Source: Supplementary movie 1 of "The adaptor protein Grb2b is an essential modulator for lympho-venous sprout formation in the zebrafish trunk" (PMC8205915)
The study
The authors compare zebrafish embryos with and without working grb2b, a gene for an adaptor protein that can act downstream of receptor tyrosine kinases such as Vegfr3. They use fluorescent vessel lines, antibody staining, gene knockdown and overnight time-lapse imaging to study how veins and lymphatic vessels form in the trunk.

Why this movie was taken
It is the wild-type reference for the time-lapse series; the companion movies show grb2b mutants. The embryo is untreated and carries two transgenes: flt4:mCitrine (green, venous and lymphatic endothelial cells) and flt1:tdTomato (red, arterial endothelial cells). There is a single panel showing the trunk, with intersegmental vessels and the posterior cardinal vein. The paper gives about 30 to 48 h post-fertilization for the overnight series; the file has 39 frames. The frames seen carry no clock or scale bar, and the exact frame interval is not given.

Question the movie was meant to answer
How do endothelial cells of the trunk vessels, especially those of the vein, behave over this period in a normal embryo?

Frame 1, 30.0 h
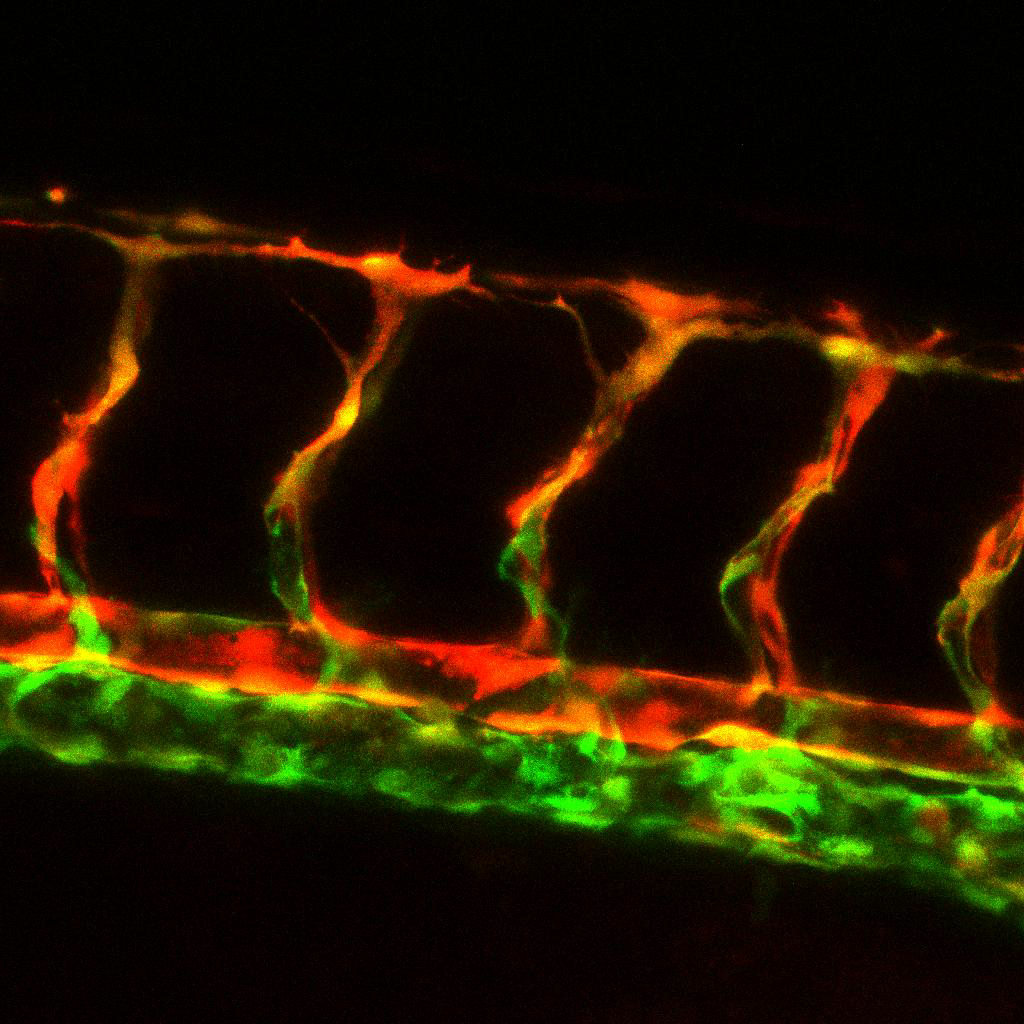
The trunk's first, arterial network is in place, and the vein below it appears to be starting a second wave of sprouting. The flt1:tdTomato-positive dorsal aorta runs directly above the posterior cardinal vein, which is strongly flt4:mCitrine-positive. Intersegmental vessels climb from the aorta between the somites and branch at the top into the dorsal longitudinal anastomotic vessel. Its endothelial cells still carry spiky protrusions and thin bridges, so its segments are probably still joining and maturing.

From other zebrafish work, Vegfc acting through Flt4 (Vegfr3) drives venous cells dorsally from about this stage. Most sprouts first fuse with an intersegmental vessel, linking aorta, vessel and vein. Either the aortic root is then lost and the vessel becomes a vein, or the venous link is lost and its cells contribute to lymphatics at the horizontal myoseptum (PMC6737902). This embryo sets the normal course of that process, against which loss of the adaptor Grb2b can be judged.

Already, flt4-positive strands extend from the vein across the aorta toward several intersegmental bases, most clearly at the first vessel, and bright venous cells cluster along the vein's dorsal side. Many intersegmental cells carry both reporters, and their lower segments are often flt4-rich. That could be reporter persisting from primary sprouting, when these cells also express flt4, or venous cells already attached; one frame cannot separate these. Intersegmental cells of a companion mutant carry both reporters too, without visible strands over the aorta, so persistence alone can explain the double label.

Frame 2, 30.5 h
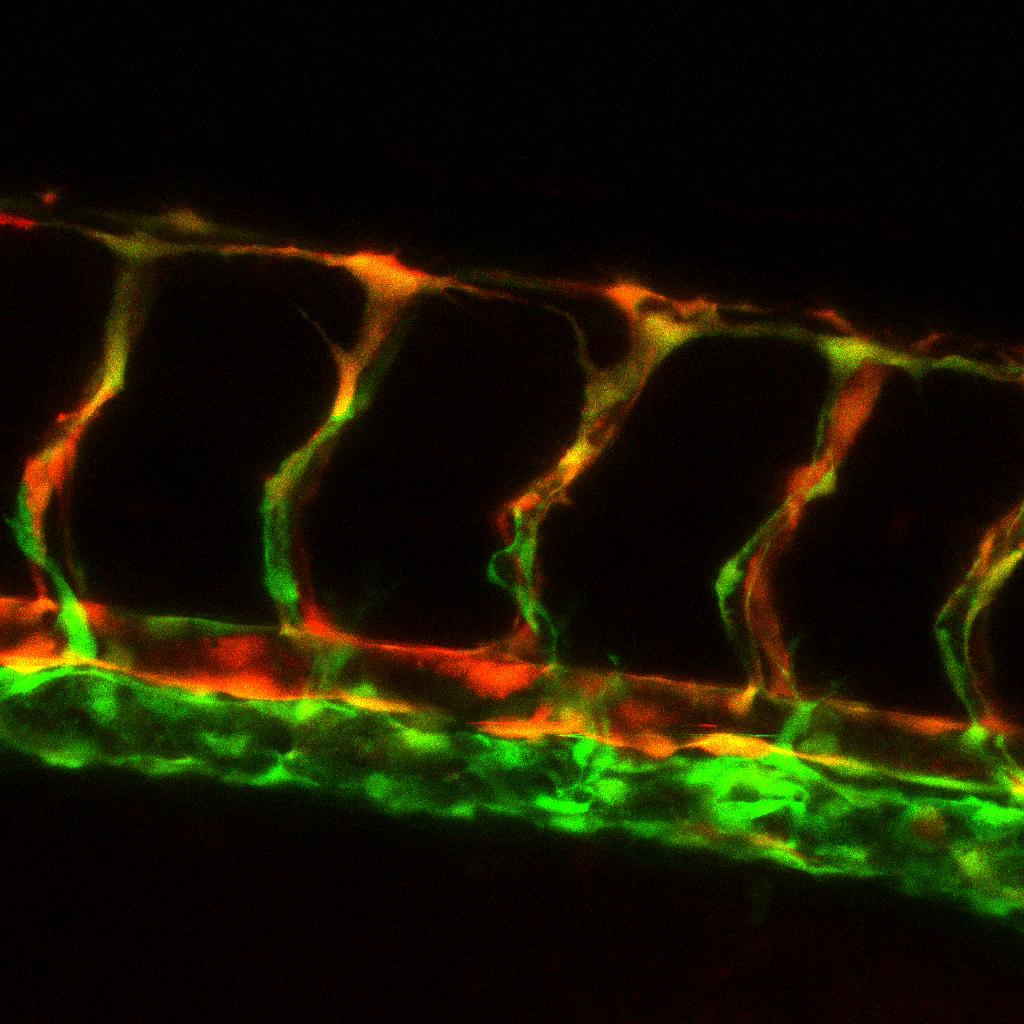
Venous endothelial cells are pressing further up over the aorta, and one sprout seems to be joining an intersegmental vessel. At the first vessel, the strongly flt4-positive cell over the aorta has lengthened. It now forms an almost unbroken strand with the flt4-positive lower flank of that vessel, while a thinner flt1-positive root still reaches the aorta. This favours venous attachment here over leftover primary-sprout reporter, though neither a shared lumen nor flow is visible.

The neighbouring vessel's lower segment has gained about a fifth in flt4 signal, but the venous strand beside its base has not clearly fused with it, so its own cells may account for that. Fine flt4-positive protrusions above the aorta near other bases suggest more sprout tips probing dorsally, probably guided by Vegfc–Flt4 signalling.

The dorsal longitudinal vessel has fewer spikes in places, consistent with maturing junctions. However, tdTomato fell by more than a quarter across the field while the vein's flt4 signal held steady, so part of this loss, and of the shift toward flt4 in the vessels, is probably bleaching.

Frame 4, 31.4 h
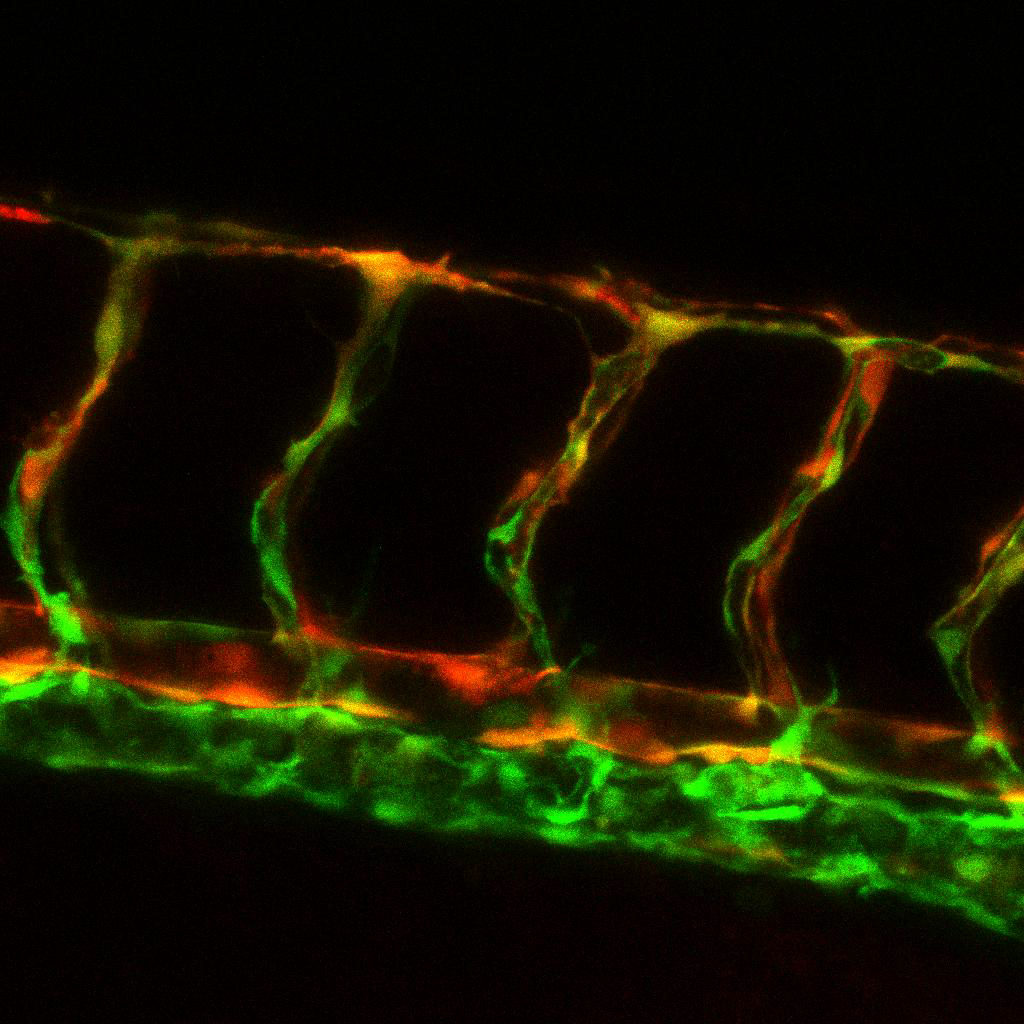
Venous endothelial cells are leaving the vein and climbing over the aorta, one by shifting its body upward and another by extending a new sprout. At the first vessel, the strongly flt4-positive cell that spanned the aorta has gathered at the aortic roof against the vessel's base, leaving only thin strands back to the vein. Its rear probably narrowed as the cell body advanced, so that broad strand was a migrating cell rather than an established venous channel.

Beside the fourth vessel, a sprout has thickened and brightened at its base and sends a long, curved protrusion past the aortic roof. Cell material is probably flowing in behind a tip that samples guidance cues such as Vegfc; whether it will join the vessel is still open.

A double-labelled cell above the second vessel's bend probably divided at about 30.9 h: a continuous strand rounded into smooth bodies facing each other across a sharp dark cleft, and both had spread again by 31.4 h. Primary-sprout cells may therefore still be adding to the vessel wall as the venous cells arrive.

Meanwhile, the third vessel's upper segment and part of the dorsal longitudinal vessel now show paired walls around dark centres, suggesting lumens are opening. The second vessel's side protrusion has largely withdrawn, as expected when primary sprouts settle.

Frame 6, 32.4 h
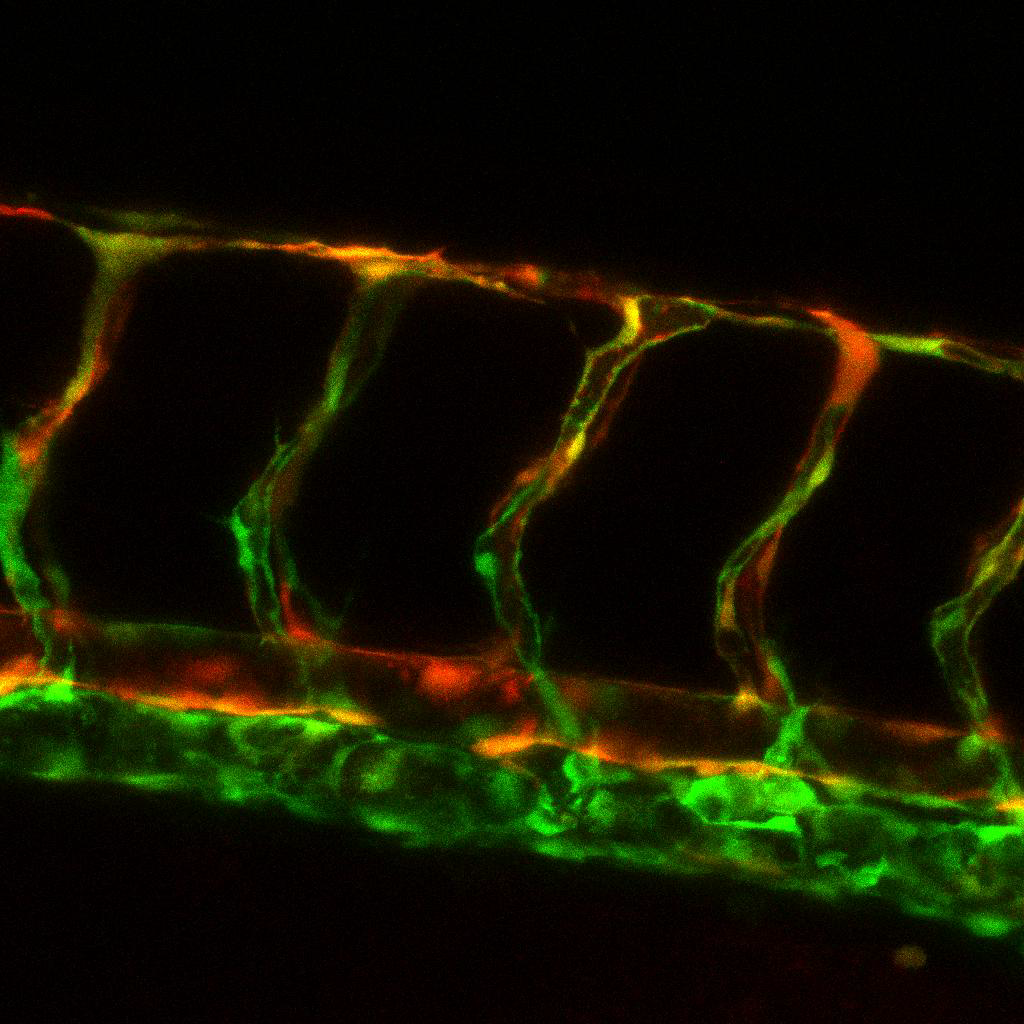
Venous endothelial cells are now moving from the aortic roof onto the intersegmental vessels. At the first vessel, the strongly flt4-positive cell body has left the roof while the vessel's lower flank has thickened upward. It probably crawled along that wall, consistent with migration; a thin strand still reaches the vein, where a short new protrusion rises.

At the third vessel, a flt4-rich strand built up over the aorta and now links vein and lower segment. At the fourth, the sprout has lost its long curved protrusion and instead runs up against the vessel base. Its tip has probably chosen the vessel as substrate, and contact may have quieted free probing. Neither link shows a shared lumen, so venous conversion is unproven.

The second vessel's solid flt4 flank has split into thin walls with spikes at the bend, suggesting cells rearranging, perhaps around a lumen. The third vessel's paired walls blurred and reappeared, so its lumen may still be unstable, or focus shifted.

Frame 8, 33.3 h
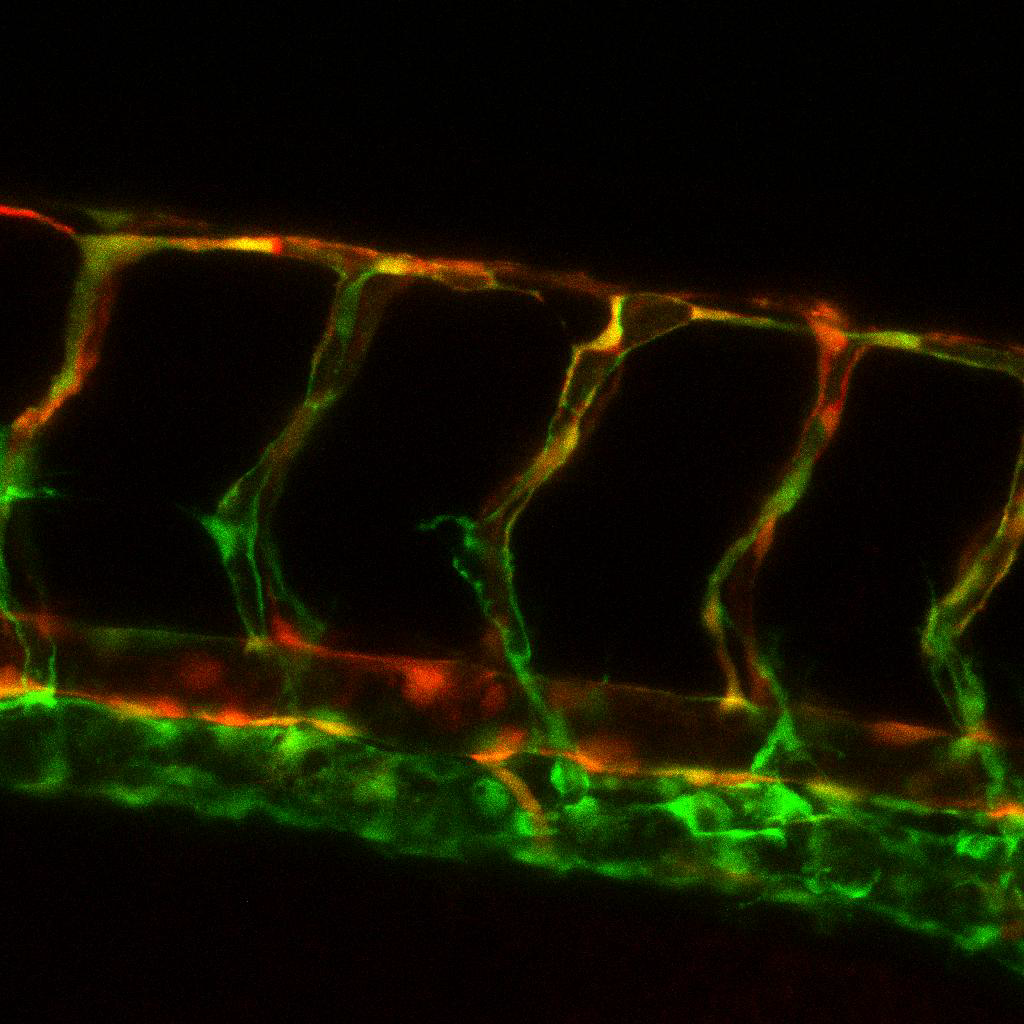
Venous-type endothelial cells are now reaching sideways off the intersegmental vessels, about halfway up. At the third vessel, a flt4-rich cell at the bend rounded up against the wall, then sent out a long, hooked protrusion, leaving a beaded strand partly lifted off the flank. The first vessel has grown a similar spiky projection at that height, and at the second the cell at the bend has become compact and pointed. In other zebrafish work, lymphatic precursors gather near this level, the horizontal myoseptum, so these cells may be testing that route, though they could still stay in the vessel wall.

Beside the fourth vessel, fine protrusions again extend past the aortic roof, so my idea that contact had quieted probing looks weak. The bright venous cluster below has thinned and opened around dark spaces, perhaps as cells stretch or feed the sprout.

Near the third vessel, a cell carrying both reporters has bent out of the aortic floor and now stretches down into the vein region, lengthening since 32.4 h. It could be a blood-forming cell on its way out, because around this age the aortic floor consists almost entirely of blood-forming endothelium (PMC11136496). A remodelling endothelial cell would look similar, and no blood marker is present.

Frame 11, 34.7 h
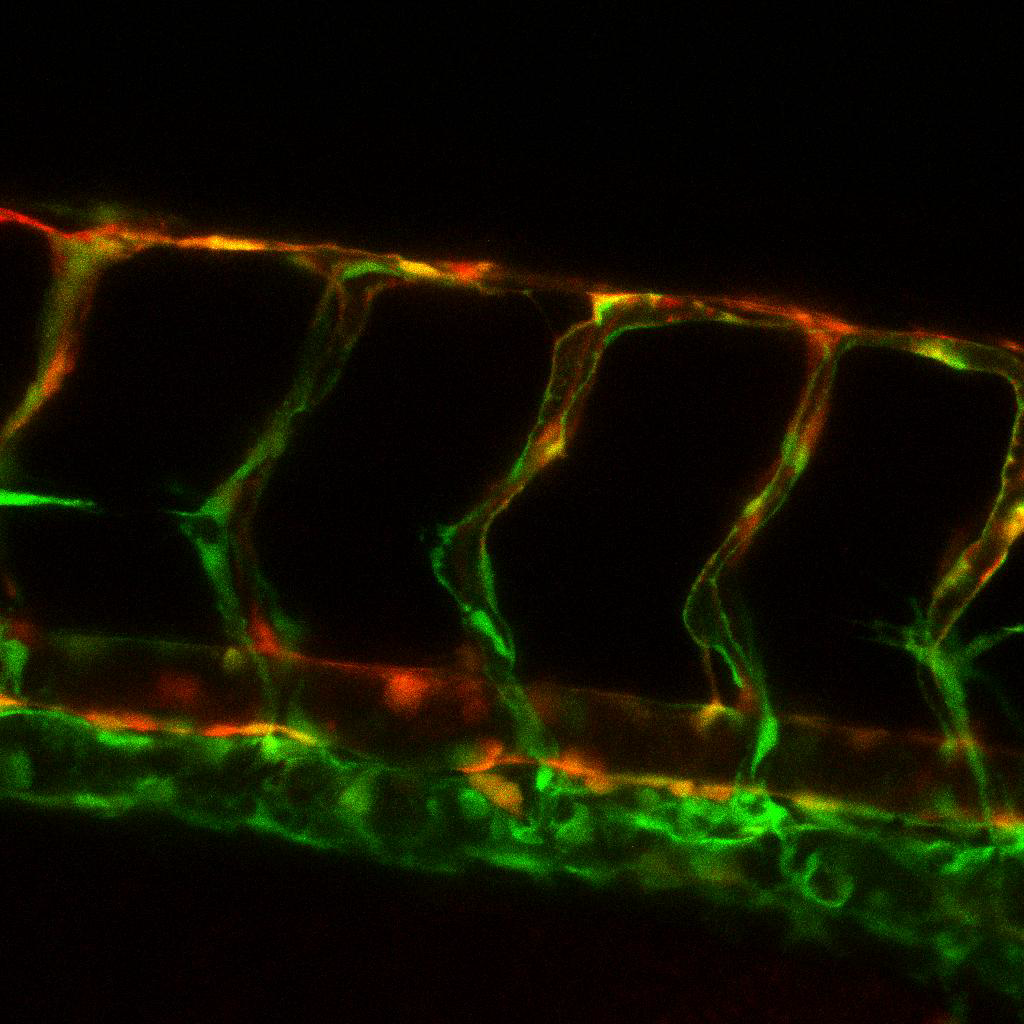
A venous-type cell on the second vessel has divided, and its neighbours are exploring the level where lymphatic precursors usually gather. The compact flt4-positive cell at the bend lost its pointed tip, rounded and, at about 34.3 h, split into two smooth bodies along the vessel axis. Both daughters then spread again, and one promptly sent out a thin protrusion, so mitosis only briefly interrupted its exploration. Neither daughter's fate is clear.

Two vessels are also loosening from the aorta. At the second, the base has come away from its old foot, which rounded off in the aortic roof, as a faint flt4-positive strand links the base to the vein. At the fourth, the flt1-positive aortic root has narrowed to a thin leg, while the sprout condensed into one elongated body with a narrowing tail, probably advancing.

At the first vessel, the spiky projection became a long, straight process within about half an hour and persisted, fitting committed migration along the horizontal myoseptum. A second flt4-rich cell is climbing over the aorta below it. The fifth vessel's bend cell now branches both ways, while the third's hooked protrusion has mostly retracted, so that probing was transient.

The dual-reporter cell below the aortic floor first reached farther across the vein region, then rounded up just under the aorta, as a cell leaving the floor to make blood would, though its identity is unmarked.

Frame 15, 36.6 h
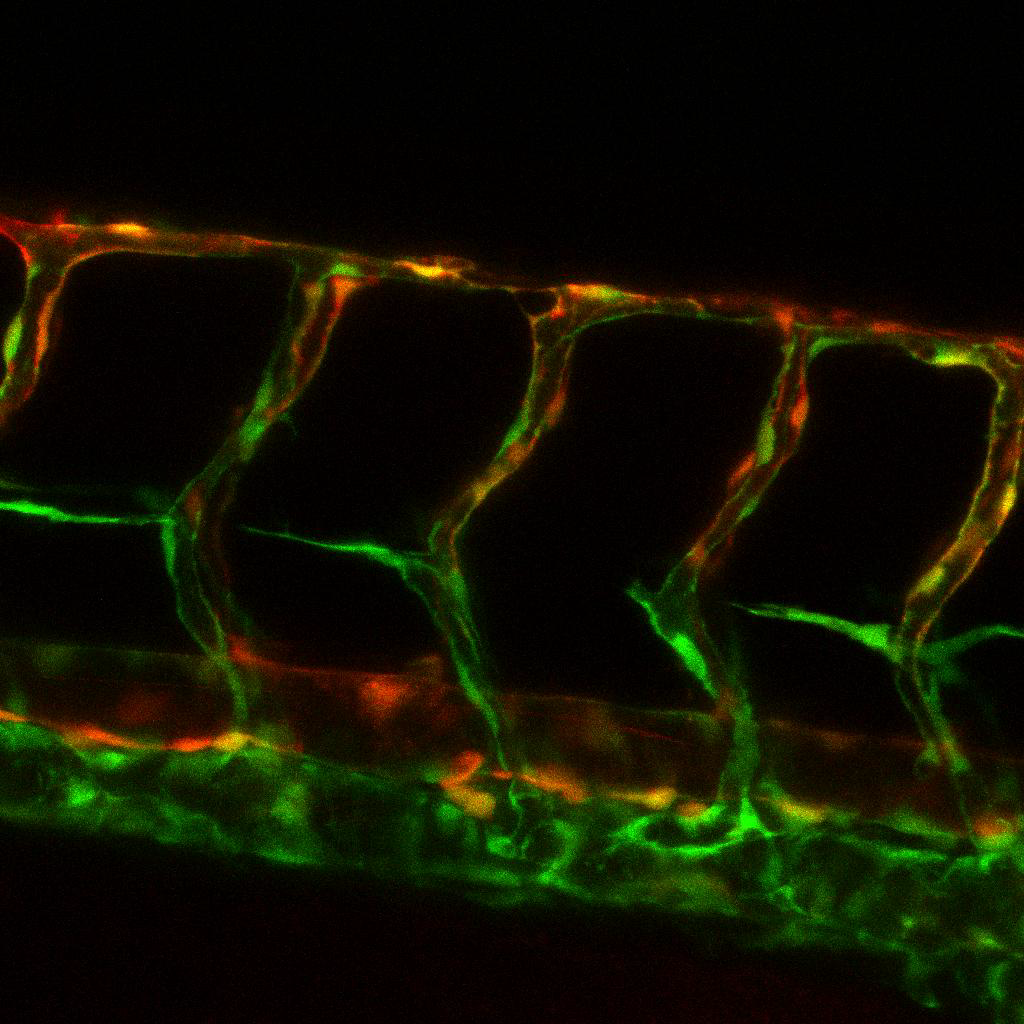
Venous cells are now doing two things: building venous roots, and emigrating along the horizontal myoseptum. At the fourth vessel, the narrow venous tail refilled within about half an hour and widened into a broad, tube-like strand across the aorta, while the thin flt1-positive aortic root dwindled and had gone by about 36.2 h. A bright flt4-positive cell also climbed this vessel's flank toward the bend.

The second vessel made the same exchange at about the same time. The faint strand from its base to the vein more than doubled in brightness by 35.2 h and became continuous, while the abandoned foot in the aortic roof dimmed. Loss of the aortic root together with gain of a venous one is how other zebrafish vessels become veins (PMC6737902), so both are probably converting, although flow is not visible.

At the third vessel the venous link instead thinned progressively, as a long process grew toward the second vessel and thickened at its base, probably as cell body followed tip. The fifth vessel's cell is advancing similarly toward the fourth.

The first vessel's process has met the second vessel's bend and held, so neighbouring cells probably made stable contact, consistent with lymphatic precursors using the myoseptum.

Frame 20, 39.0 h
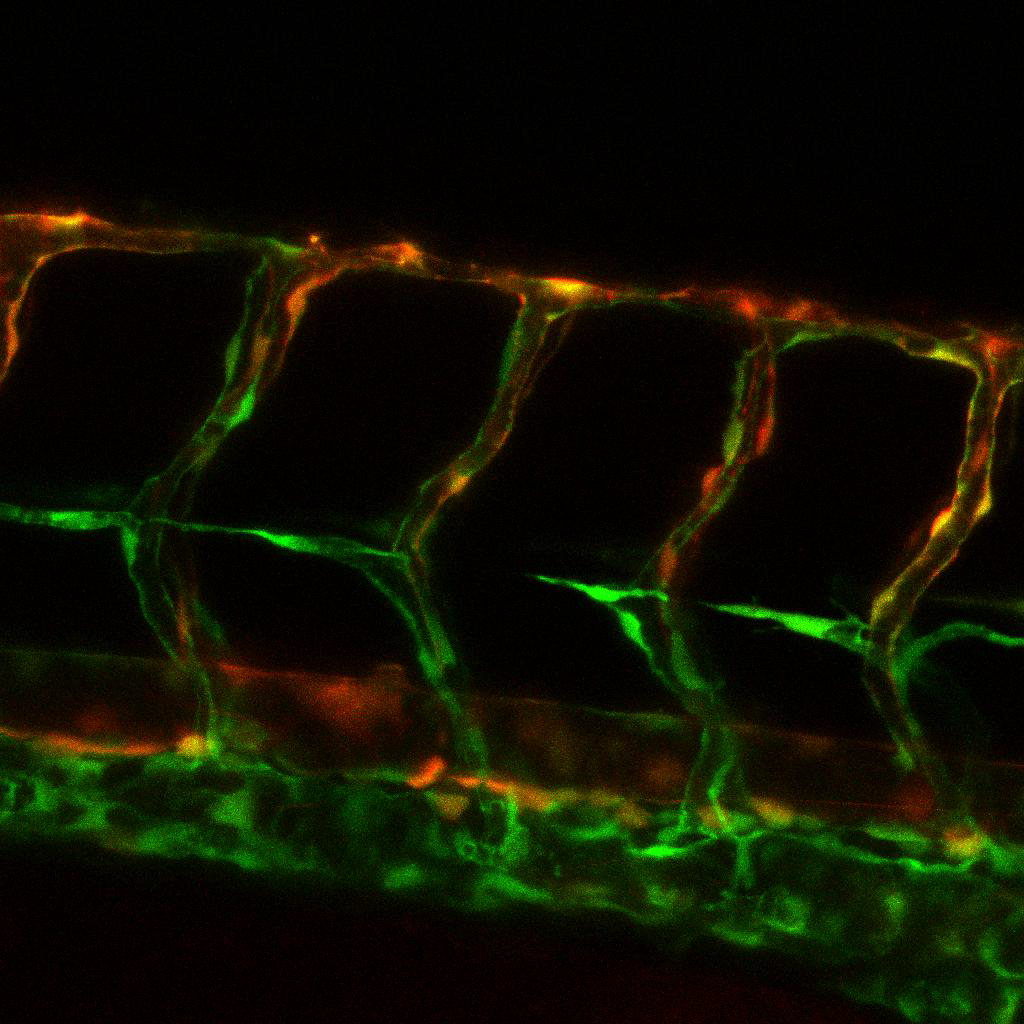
The venous cells are now linking up into a chain along the horizontal myoseptum, each vessel's emigrant reaching toward the next. The third vessel's process closed its gap to the second vessel's bend by about 38 h and has held, and its cell body has moved out along the strand. The fifth vessel's tip has stalled just short of the fourth, but its cell body still moved outward, leaving a thinner, spiky attachment. These are probably lymphatic precursors, though shape and flt4 alone cannot prove it.

At the fourth vessel, the flt4-positive cell first sent a thin protrusion upward, withdrew it, then grew a long process toward the third, as if choosing among directions. Two bright bodies now sit there, but I saw no rounding, so division is uncertain.

Meanwhile its venous root resolved into paired walls around a darker centre, suggesting a lumen. The third vessel's venous link did not keep thinning as I described at 36.6 h: it refilled and broadened, so one vessel can gain a venous root while also supplying emigrants.

